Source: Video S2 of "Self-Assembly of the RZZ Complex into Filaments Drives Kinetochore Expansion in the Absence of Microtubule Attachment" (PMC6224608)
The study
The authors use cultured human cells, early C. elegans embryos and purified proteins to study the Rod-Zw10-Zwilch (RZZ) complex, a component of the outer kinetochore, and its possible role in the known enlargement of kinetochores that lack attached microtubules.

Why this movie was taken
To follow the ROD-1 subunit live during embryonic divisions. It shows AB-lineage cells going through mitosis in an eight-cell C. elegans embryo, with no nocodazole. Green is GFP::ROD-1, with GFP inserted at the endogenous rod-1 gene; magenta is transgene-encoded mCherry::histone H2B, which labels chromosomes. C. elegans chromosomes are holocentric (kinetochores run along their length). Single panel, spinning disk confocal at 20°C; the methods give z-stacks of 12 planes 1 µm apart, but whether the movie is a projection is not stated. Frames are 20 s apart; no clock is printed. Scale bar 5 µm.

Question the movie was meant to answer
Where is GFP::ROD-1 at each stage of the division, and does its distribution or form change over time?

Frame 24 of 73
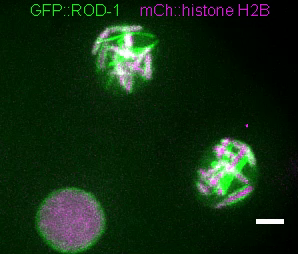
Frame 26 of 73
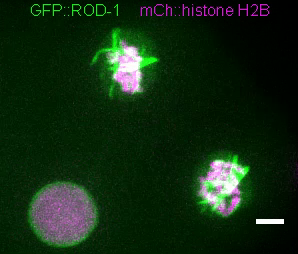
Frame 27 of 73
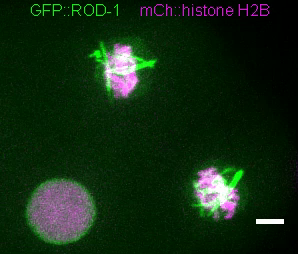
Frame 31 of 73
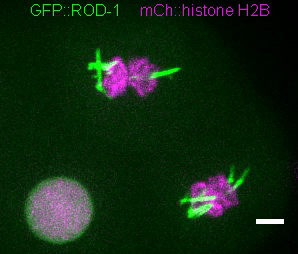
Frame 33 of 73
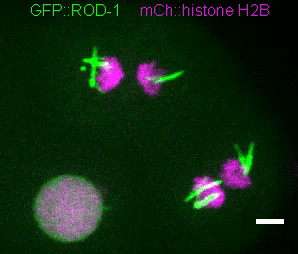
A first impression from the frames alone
ROD-1 polymers sort to both spindle poles before the chromatids separate. Seen: rods scattered among chromosomes become clusters on opposite sides of the plate while the chromatin is still a single plate. In the third cell the clusters lie about 4 µm to either side at frame 56, before the split near frame 59. Established: RZZ recruits Spindly and dynein, a minus-end motor. Inference: free polymers carry an active dynein adaptor and travel poleward as cargo. Chromatid movement cannot explain motion before anaphase.

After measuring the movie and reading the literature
Kinetochore-protein rods flank chromosomes before they split
Loose rods of the kinetochore protein ROD-1 gather on both sides of the aligned chromosomes before these split, clearly in 2 of 3 cells and partly in the third; the paper already reports that the rods cluster at the spindle poles and that this needs the dynein adaptor SPDL-1 (Spindly).

In eight-cell C. elegans embryos with GFP on ROD-1, rods of the protein form in the nucleus before mitosis. The first reader noticed them on opposite sides of the chromosomes before the chromatids part and proposed that Spindly and dynein haul them to the poles.

What this movie cannot test comes first: it carries no tubulin, pole, Spindly or dynein marker, so it shows position relative to chromosomes, not cause.

The sorting is clear in two of three dividing cells and partial in the third. In the late lower-left cell the two halves of the GFP signal move from -1.1 and +1.8 µm at frame 53 to -4.3 and +4.0 µm at frame 59, while the chromatin is one tight plate that separates only at frame 60. The rods also draw in towards the spindle axis (2.2 to 1.25 µm) while the plate keeps its width. In the upper AB cell the halves are about 3.2 µm out at frame 29, with chromatin splitting at 31. In the tilted right AB cell they reach only -3.0 and +2.5 µm by frame 30, with most signal still over chromatin. Against a tidy account: frames 31-33 of the stated window are anaphase, one filament continues to cross the plate, and the off-plate fraction first falls during congression. In Video S1, two of two AB cells measured resolve into two clusters, without a chromosome marker. In Video S3, truncated ROD-1 rods do not gather at poles by eye, but my measurement of it failed.

None of this is new. The paper says, citing this movie, that filaments segregate by clustering at spindle poles, and that SPDL-1 depletion spares filament formation but prevents clustering, suggesting tethering via dynein. Figure 4C at 400 s shows rods flanking a single plate. Figure S4F places them at tubulin-marked poles in an anaphase cell, and Figure S4G shows spdl-1(RNAi) rods left on the plate. Figure 5F shows that rods of truncated ROD-1 do not cluster.

Dynein's part remains inferred from Spindly. Whether rods walk or are tethered is open: averaged outward movement, 0.7 to 2.1 µm per minute per side, is slower than the 0.1 µm per second reported for human ZW10 foci, which leans towards tethering, but these are averages rather than tracks and the systems differ.

Verdict: real, and already reported and perturbed in the source paper. What is left is a time course in three cells.

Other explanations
1. Carried by separating chromatids. Against: in 2 of 3 cells clusters are 3-4 µm out with one plate. Under 3% for those two; not firmly excluded for the right AB cell.
2. Passive squeezing out as the plate forms. For: rods leave chromatin while the plate tightens. Against: in the late cell they keep moving out after the plate is tight and converge towards the axis; spdl-1(RNAi) rods stay on the plate (one example). About 5%.
3. Microtubule flux or non-specific drag. Against: SPDL-1 dependence; filaments without SPDL-1 do not cluster, though those are longer and cytoplasmic, so an imperfect control. About 7%.
4. spdl-1(RNAi) acts through a general spindle defect rather than the filaments. Chromosomes did separate in the one pictured cell. About 7%.
5. Projection or focus artefact. Against: two clear cells here, two in Video S1, the Fig 4C cell, fixed cell in S4F. Under 2%.

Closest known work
Nearest: PMC6224608 (opened; the source): same movie, same event, same explanation, and the SPDL-1 depletion suggested as a check. Left as new: only a measured time course in three cells.
PMC3030593 (opened in passages): human RZZ and Spindly carried by dynein from kinetochores to spindle poles, ZW10 foci at 0.098-0.123 µm/s; differs in being foci shed from kinetochores under NDGA, not free filaments.
PMC13245919 (opened in passages): outer-kinetochore linear elements in C. elegans oocytes; cites the source for mitotic filaments; the passages read do not describe pole sorting.
PMC10711656, PMC9481740 (abstracts only): RZZ-Spindly and dynein recruitment at the corona.

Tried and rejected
A check: free principal axis flips when chromatin is round, and its mask removed green over chromosomes; replaced by a fixed axis and whole-green mask. A check, right AB cell: stray pixels inflated perpendicular spread and the axis was guessed; redone in a check, which upgrades this cell from uninformative to partial. A check, mmc4: area, centroid and overlap changed with focus; not used as evidence. Cell identity: the late cell divides about 29 frames after the upper AB cell and may be an EMS descendant (inference), so no claim is made for AB cells as a class.

